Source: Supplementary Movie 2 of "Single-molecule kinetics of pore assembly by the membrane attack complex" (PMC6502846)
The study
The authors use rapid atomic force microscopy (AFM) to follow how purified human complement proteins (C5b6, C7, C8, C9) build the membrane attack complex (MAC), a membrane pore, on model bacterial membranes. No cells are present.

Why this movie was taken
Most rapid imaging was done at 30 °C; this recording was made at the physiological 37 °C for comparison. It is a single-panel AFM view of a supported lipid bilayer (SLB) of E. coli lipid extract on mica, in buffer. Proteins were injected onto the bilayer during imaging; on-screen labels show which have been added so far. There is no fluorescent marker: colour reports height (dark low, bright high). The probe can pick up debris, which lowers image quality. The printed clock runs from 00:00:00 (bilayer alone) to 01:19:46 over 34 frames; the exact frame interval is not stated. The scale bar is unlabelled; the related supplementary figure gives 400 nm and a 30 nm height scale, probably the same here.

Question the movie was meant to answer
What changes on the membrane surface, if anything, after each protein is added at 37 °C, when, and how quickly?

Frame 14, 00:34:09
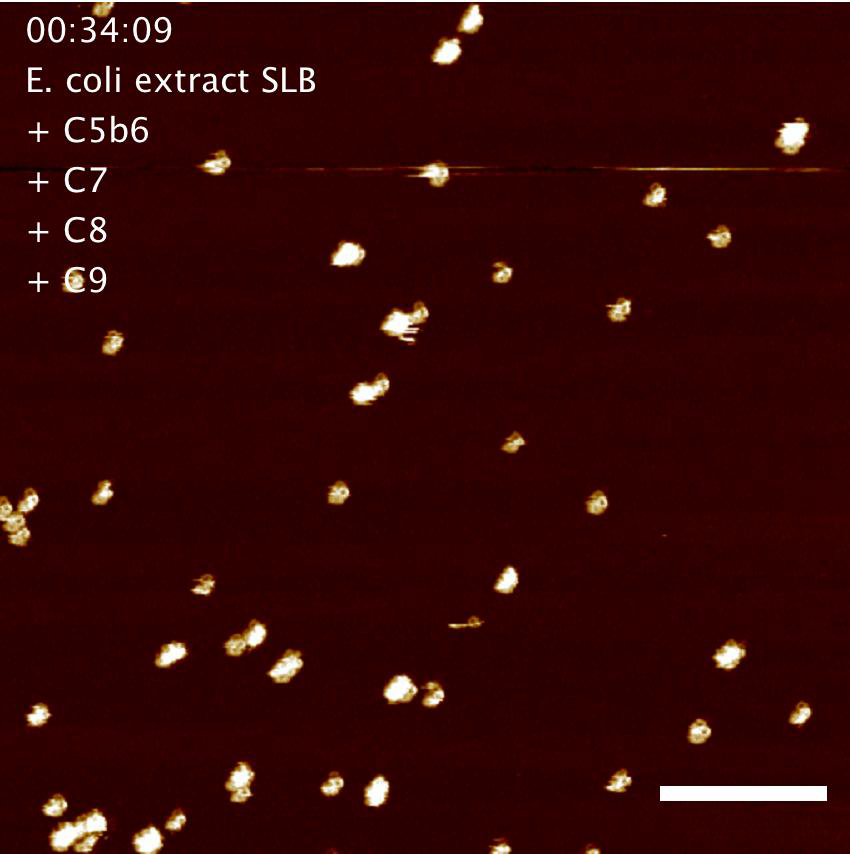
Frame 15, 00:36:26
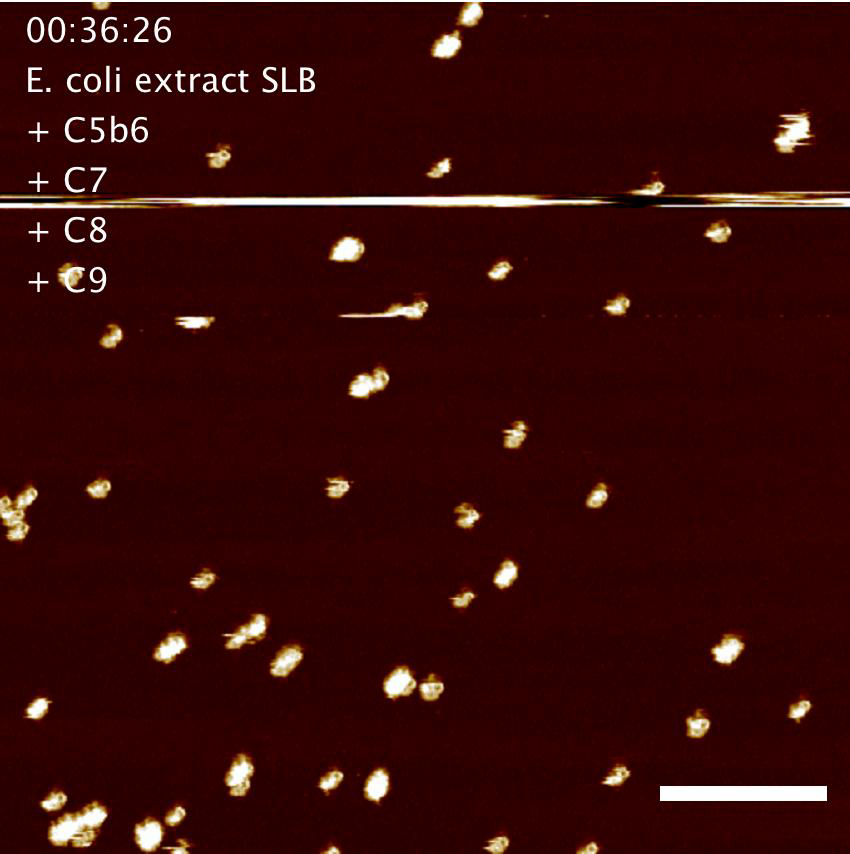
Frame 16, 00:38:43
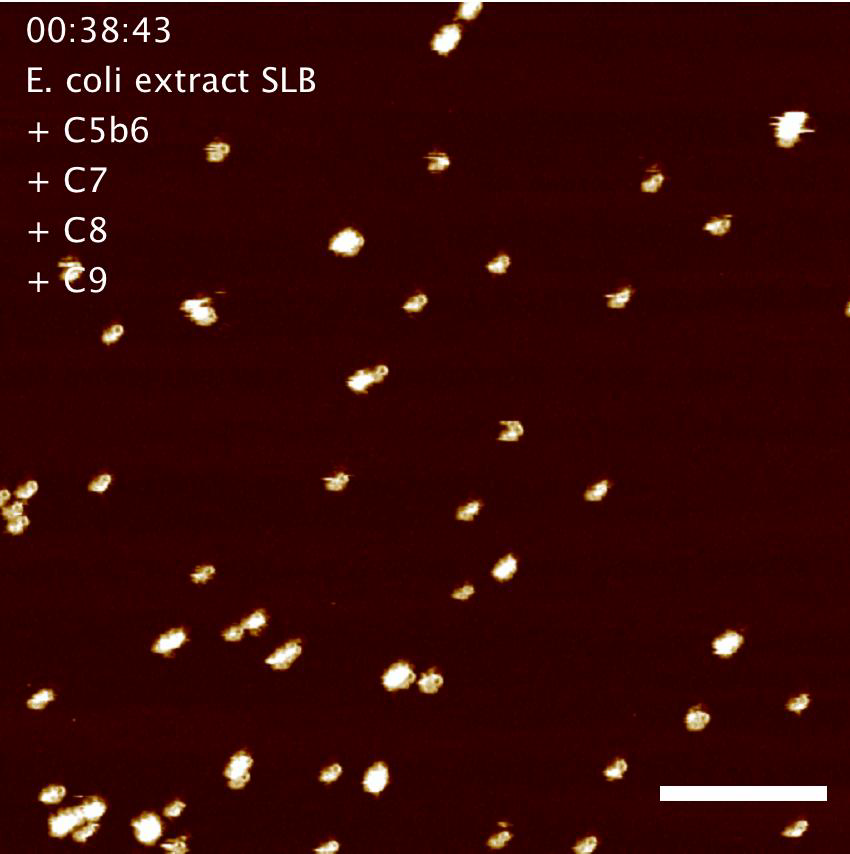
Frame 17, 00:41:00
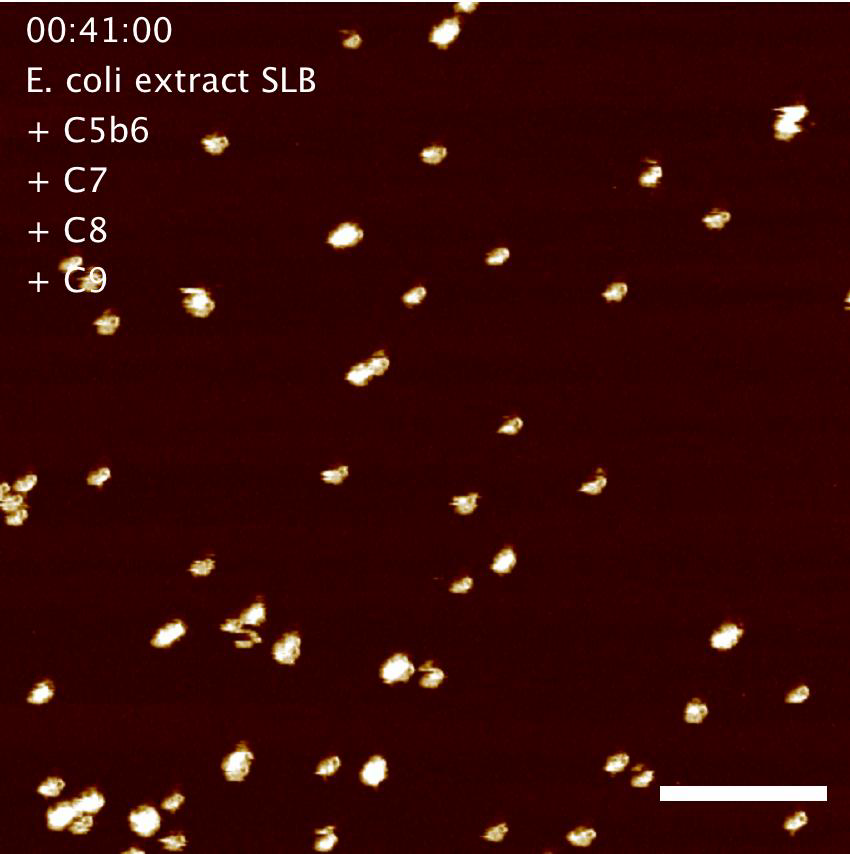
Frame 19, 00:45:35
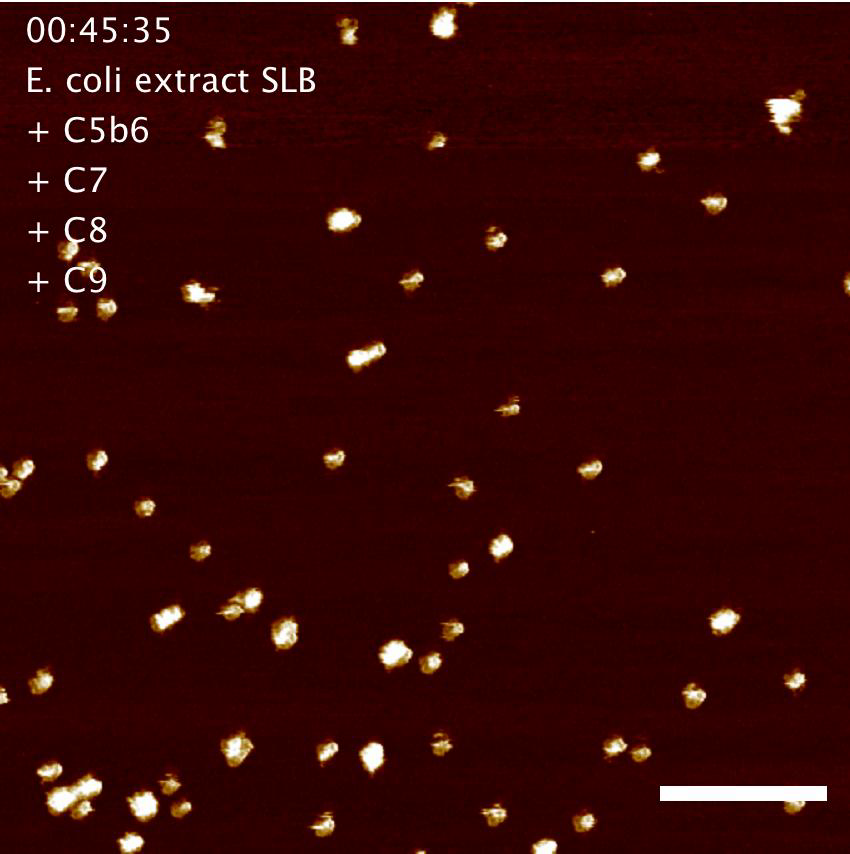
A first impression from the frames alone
Late MACs are almost never caught half-built, so visible growth at 37 °C may be much shorter than one scan. Scans are about 2 min 17 s apart. If a MAC rose gradually over about 2 min, as the notes say for a single pore in the authors' faster 30 °C recording, most new sites should be partial when first imaged. Of roughly 19 late starts in the notes, only about two show a lesser precursor: the speck near the right edge in frame 13, and the streak beside the right-hand tall cluster in frame 31. The rest first appear at about single-MAC size. The fraction caught partial should roughly equal growth time divided by scan interval, so the visible phase would last tens of seconds or less. Either C9 addition is much faster at 37 °C, or partial rings stay mobile and unseen until nearly complete, so that the abrupt event is arrest rather than growth. The main alternative is that a broad or doubled tip makes a short C9 arc look full-sized.

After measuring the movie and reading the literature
Few half-built immune pores, but too few events
At 37 °C only 2 of 18 late immune pores looked clearly part-built when first scanned, but a 30 °C movie resampled at the same slow rate would give about 1 to 6 depending on how it is scored, so this movie cannot show whether pores grow faster when warm.

The test that would decide this, fast small-area imaging at 37 °C or raw heights, is not available, so the interpretation stays open.

The membrane attack complex is a ring of up to 18 C9 copies. The first reader saw that at 37 °C, with a scan every 137 s, late pores are rarely part-built when first seen, and proposed very fast C9 addition or hidden mobile rings.

The observation holds. Of 18 late sites, two were below 0.6 of their later colour-volume when first scanned: the frame-13 speck (0.16) and the frame-31 streak (0.27-0.42). The median was about 1.0. Both also count among the 12 sites without a crowding neighbour. A frame-25 streak may be a third, but tip slips and a failed scan follow or adjoin it.

The inference is too strong. The partial fraction is not simply growth time over scan interval, because a ring looks clearly partial for only part of its growth. As a control I resampled 15 births from the 30 °C movie at 137 s. At cuts of 0.5, 0.6 and 0.7 of plateau, 25, 32 and 40 % were partial. Allowing for uncertainty in those births, counts as low as at 37 °C have P = 0.20, 0.07 and 0.07 for 18 sites, and 0.43, 0.24 and 0.12 for the 12 cleaner ones. Against my reading, all of these lean towards fewer partials at 37 °C, and without the bootstrap P is 0.04 at two cuts. The six later 30 °C births match well (8-24 %), but that subset is small and chosen afterwards. Growth times read from Supplementary Fig. 13 predict 31 % (P = 0.05), or 15 % at double speed (P = 0.46). A modest speed-up fits; none is demonstrated.

The tip may contribute. Simulated six-subunit arcs reach 0.59-0.69 of full volume under a 10-30 nm tip. Some deposits show a ring with a lower-left shoulder, but the orientation test for a double tip was weak. Tip shape as the cause is untested.

Mobile partial rings have no positive support: zero signal in the previous scan is equally expected if C5b-8 is nearly invisible, and most of the selected 30 °C births brighten in place.

The source paper already reports that each pore completes within seconds to minutes, 112 ± 17 s on average, and Fig. 3 says within a few frames. It uses this movie only for initiation, 530 s, about twice as fast as at 30 °C. I found no 37 °C growth time. That gap remains, and 2 of 18 cannot fill it.

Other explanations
1. Faster C9 addition at 37 °C. For: initiation is about 2x faster (Supplementary Fig. 9); compressing Movie 1 traces gives P(2 or fewer of 18) = 0.17 at 1.5x, 0.27 at 2x, 0.52 at 3x, 0.71 at 4x, against 0.04 uncompressed. Against: 30 °C growth is not excluded once event uncertainty is included (0.07). Some speed-up about 50 %, compatible with the main reading; more than 3x about 15 %.
2. Mobile partial rings seen only on arrest. For: most cleaner sites read zero in the previous scan. Against: in-place growth predicts that too, and most selected Movie 1 births brighten in place over several 13 s frames. Not tested directly at 37 °C. About 5 %.
3. Ready-made poly-C9 landing. Against: the supplement reports that poly-C9 does not bind this membrane (Supplementary Fig. 2 caption). Not tested here. About 3 %.
4. Broad or doubled tip hides short arcs. For: the simulation, and four deposits in the frame 30-32 crop show a small ring with a lower-left shoulder (by eye; one other is a tall aggregate without it). Against or weak: the orientation test over 15 sites gave r 0.90 same against 0.83 rotated in frame 30, and same beat rotated in only 67 % of pairs (frame 34: 0.89 against 0.79, 80 %). A plausible contributor, not shown as the cause.

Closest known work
PMC6502846 (opened, the source; nearest): same system, states that completion is much faster than initiation, and measures growth at 30 °C. What is left as new is only the first-scan partial count at 37 °C (2 of 18), which does not fix a rate.
PMC6093860 (opened, selected passages): C9 TMH1 as a brake, insertion coupled to one-by-one elongation; structural, no growth timing found.
PMC4381977 (suilysin AFM), PMC9418332 (perforin-2 high-speed AFM), PMC6294249 (MAC cryoEM): search abstracts only, not opened; related proteins or structure, no MAC growth rate at two temperatures seen.
Five searches.

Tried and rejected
- First registration locked onto printed text; redone.
- First Movie 1 list mixed births with ring jumps; rebuilt, and 15 chosen by eye. This selection is a weakness, and f120 is contaminated: results without it are, for 18 sites, P = 0.34, 0.13 and 0.11 at the three cuts.
- Large windows inflated crowded sites (up to 1.9); a smaller window kept the count below 0.6.
- A stricter detection level (0.15) gave 21, 29 and 36 % and P = 0.30, 0.12 and 0.10.
- Double-tip orientation test: weak margin.
- Movie 1 kept at every second frame; colour not converted to height; tall objects clip.

